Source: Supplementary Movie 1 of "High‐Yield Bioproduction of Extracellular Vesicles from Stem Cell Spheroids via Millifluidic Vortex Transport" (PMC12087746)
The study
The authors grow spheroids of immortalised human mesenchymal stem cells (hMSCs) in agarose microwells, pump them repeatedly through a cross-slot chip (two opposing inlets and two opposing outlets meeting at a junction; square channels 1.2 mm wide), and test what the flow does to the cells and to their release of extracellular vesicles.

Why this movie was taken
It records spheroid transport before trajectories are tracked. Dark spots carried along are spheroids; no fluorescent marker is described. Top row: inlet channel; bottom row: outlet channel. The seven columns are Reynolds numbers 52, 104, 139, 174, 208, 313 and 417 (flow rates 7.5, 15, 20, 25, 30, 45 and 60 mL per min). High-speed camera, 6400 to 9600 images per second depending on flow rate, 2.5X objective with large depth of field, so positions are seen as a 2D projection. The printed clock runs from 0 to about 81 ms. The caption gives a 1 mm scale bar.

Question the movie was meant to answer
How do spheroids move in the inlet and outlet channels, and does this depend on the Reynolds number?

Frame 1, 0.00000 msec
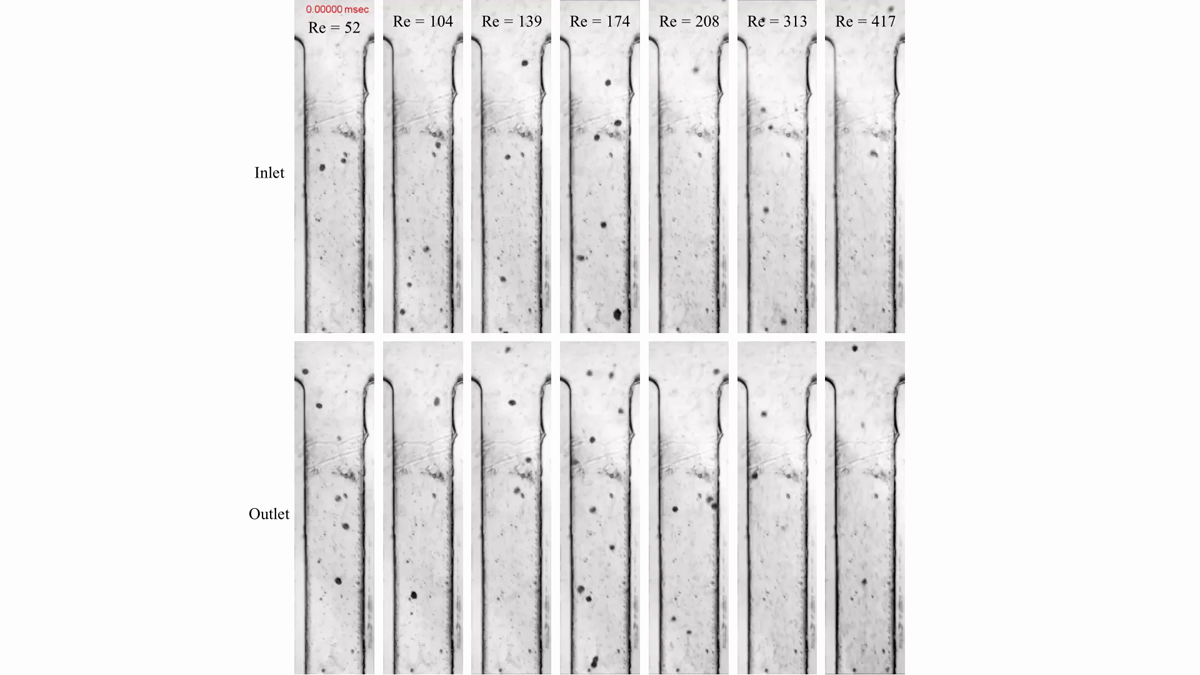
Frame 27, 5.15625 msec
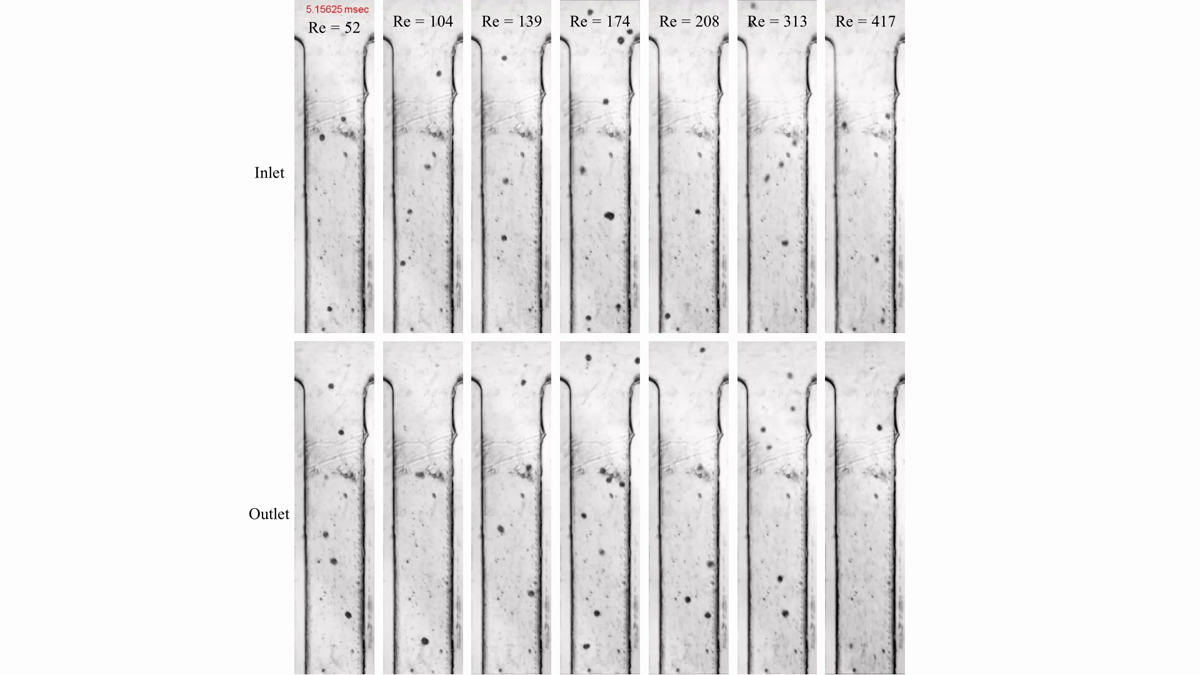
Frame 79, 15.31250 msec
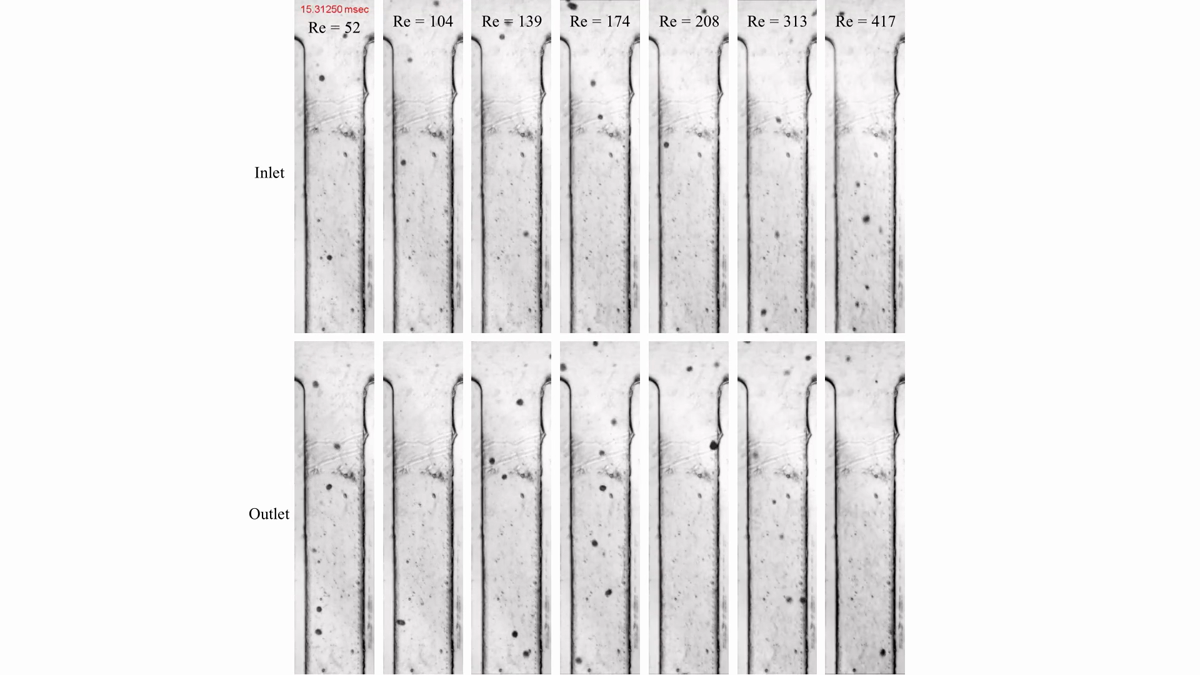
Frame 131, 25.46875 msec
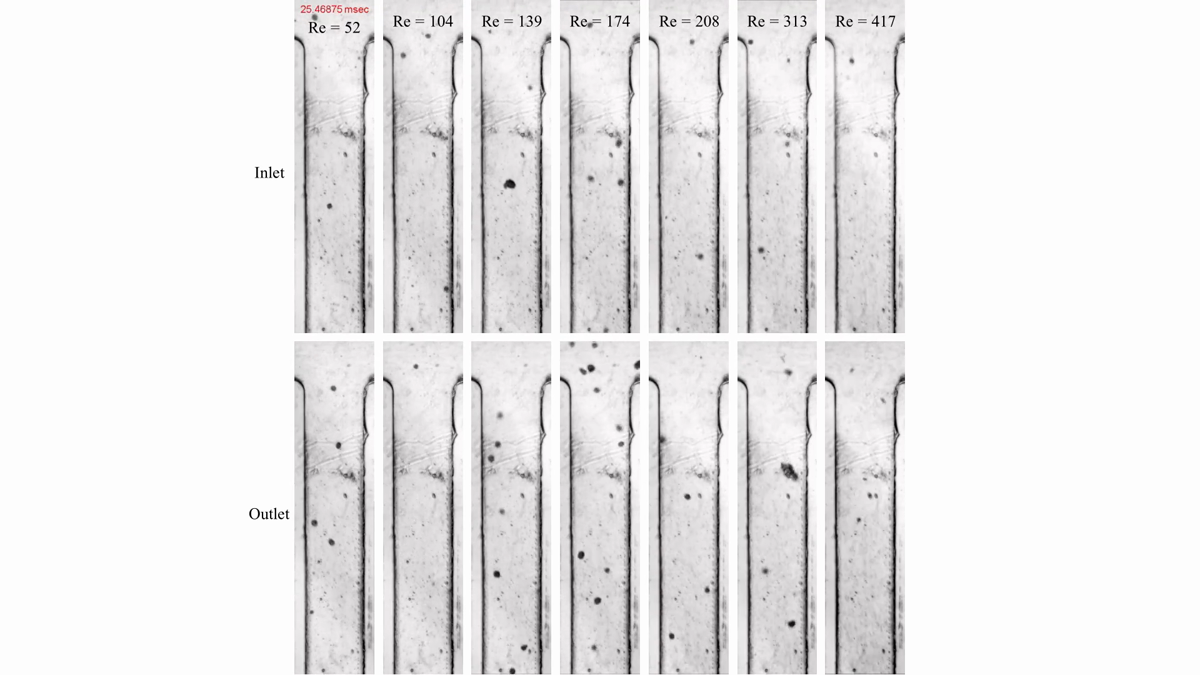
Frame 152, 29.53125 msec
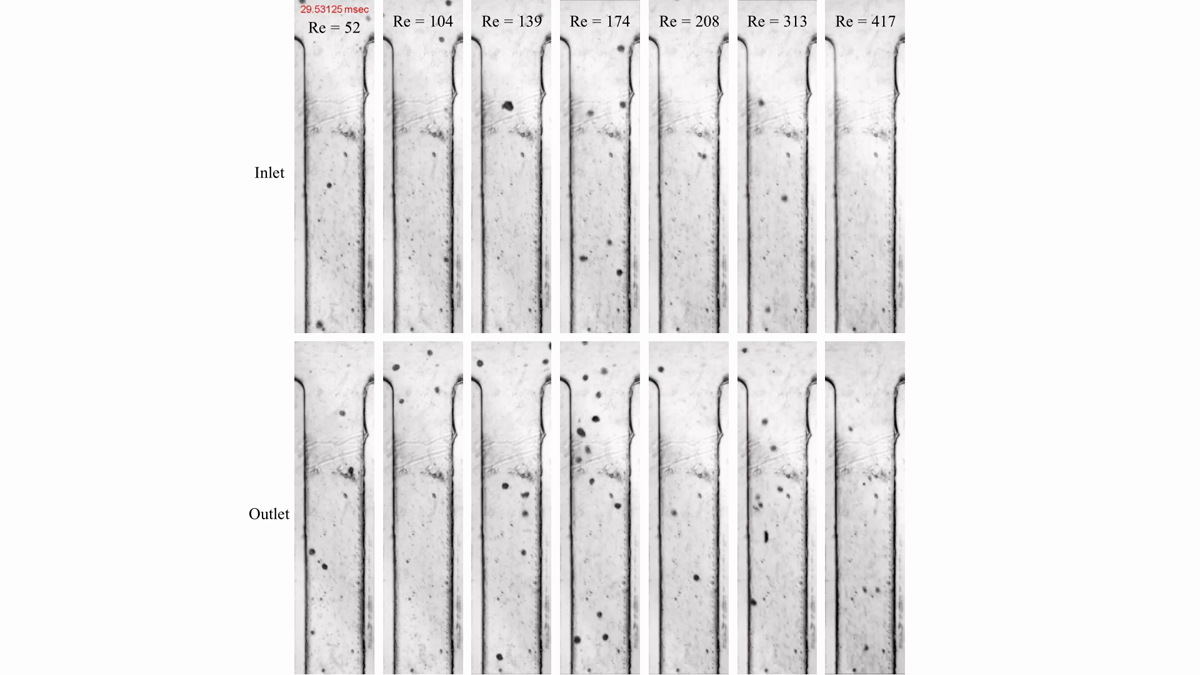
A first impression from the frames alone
Distance per swing barely changes with flow, so wall-shear pulses become faster rather than simply more numerous. Seen: a half-swing shortens from about 10 ms at Re 52 to 2-3 ms at Re 174-313, while the distance travelled stays near 1 mm. Inference: swirl speed scales roughly with axial speed, so the number of wall visits per pass is set mainly by geometry, while flow sets pulse frequency and strength. Raising the flow rate would then change shear amplitude and frequency together, which confounds a simple dose-response of vesicle release. Sideways speed fades downstream at Re 52-208, so most pulses should occur close to the junction.

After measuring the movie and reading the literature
Spheroids swirl faster with flow, not tighter
In one movie, pumping stem-cell spheroids faster made their sideways swings quicker with no clear change in the distance per swing up to Reynolds number 208, but swings lengthened by 313, and the lower-flow part largely follows from speed graphs the authors already published.

The claim as written, that distance per swing barely changes from Re 52 to 313, fails a direct test. At equal swing width, distance rises with Re once 313 is included (exponent 0.41 [0.19, 0.64]), and more clearly over Re 104-313. Three tests the interpretation needs cannot be run on this movie: depth-resolved wall distance, local stress, and vesicle release at matched shear.

Opposing streams meet in this chip and leave as a spiral vortex that carries the spheroids. I tracked them in every panel. Inlet speeds match the paper's Fig. S3, 90-99% of strong detections were tracked at Re 52-313, and Re 417 was untrackable.

What is seen is narrower. At Re 52-208, 63 of 169 tracks gave 142 full half-swings, and distance shows no clear dependence on Re by three estimates, with wide limits. Median half-swing time falls from 11 ms at Re 52 to 2.3-2.8 ms at Re 174-208 and 2.4 ms at 313. Turning points per mm show no trend. Sideways speed fades downstream in all six tracked panels.

The 1 mm figure describes completed, tight swings. Whole-track half-pitch is 2.2-2.7 mm up to Re 208 and 3.1 mm at 313; it grows with swing width and downstream. Spheroids therefore follow a family of spirals. A simulation at Re 120 likewise found that entry position controls the swings.

The simplest cause, inferred, is an inertial vortex that spins nearly in proportion to inlet speed. The source paper already shows lateral speed linear in Re up to about 208, with a shortfall from 313, and residence time proportional to 1/Re. It does not plot swing distance or frequency; those numbers, and the longer swings at 313, are all that is added. There is one recording per Re and no replicate.

The wall-shear reading is not shown. The view is a projection, most swings at Re 174-313 are far narrower than the channel, and projected near-wall visits per mm rise with Re (exponent 0.36 [0.08, 0.84]) rather than staying fixed. 'Rather than more numerous' also fails for the 2 h experiment, where passes rise fourfold. Stress, swing rate and swing number are confounded by scaling, but no swing measure jumps at the release threshold between Re 174 and 208. The straight-channel control argues against ordinary channel shear at Re 208.

Overall: an ordinary consequence of published plots up to Re 208, with an unsupported wall-pulse interpretation.

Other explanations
R1. Distance per swing lengthens with Re. For: fixed-width exponent 0.41 [0.19, 0.64] over Re 52-313 and 0.71 over 104-313; whole-track half-pitch 3.06 mm at 313. Against: nothing clear at Re 52-208 (0.06 [-0.20, 0.37]); whole-track exponent 0.13 [0.00, 0.27] is small. Likelihood for a real lengthening by Re 313: 0.7; for a steady trend at Re 52-208: 0.25.

R2. Only completed swings are counted (92 of 239 tracks). For: completed swings have medians 0.7-1.4 mm against 2.2-3.1 mm for whole tracks. Explains the '1 mm' value, likelihood 0.8; the lack of trend at Re 52-208, 0.2, since the whole-track estimate agrees.

R3. Tracking or smoothing losses at Re 313. For: recall 0.90 there. Against: equal-distance smoothing and two prominence limits leave it unchanged; the paper's manually corrected tracks show the same shortfall in lateral speed. Likelihood as main cause of the Re 313 change: 0.2.

R4. Different clocks per panel. Against: inlet speeds match Fig. S3, and distance needs no clock. Likelihood 0.03.

R5. Channel wall shear alone drives release. Against: a straight channel, reported at Re 208, gave about control levels (three points visible, Fig. S5). Whether wall shear was matched is not stated.

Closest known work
PMC12087746 (source, opened): nearest. Same recordings; reports lateral speed and residence time against Re, from which a constant ratio up to Re 208 follows. Left as new: only the explicit distance-per-swing, turns-per-mm and downstream numbers, and the longer swings at Re 313.
PMC10372015 (opened, passages): simulated sphere in a cross-slot vortex at Re 120; counts peaks, amplitudes and spacing, and shows entry position controls them. Differs: one Re, aspect ratio 0.6, junction only.
PMC12915174 (opened, passages): vesicle release from spheroids in a reversing baffled tube with adjustable speed and reversal. Differs: no cross-slot, no swing kinematics.
Cross-slot flow papers cited by the source were not found by one search and were not read.

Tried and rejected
First tracker assumed too low an axial speed and broke tracks. A second linked faint detections and apparently missed steep swings at Re >=208, giving a false early fall; replaced, with recall checked. Re 417 outlet dropped. Decay length proportional to Re: 3.5, 8.9, 6.0, 9.3, 5.4, 10.7 mm, wide limits, non-monotonic, no law claimed. Repeated frames: none found. My earlier reading that distance is flat over Re 52-313 was rejected after the fixed-width and Re 104-313 tests.

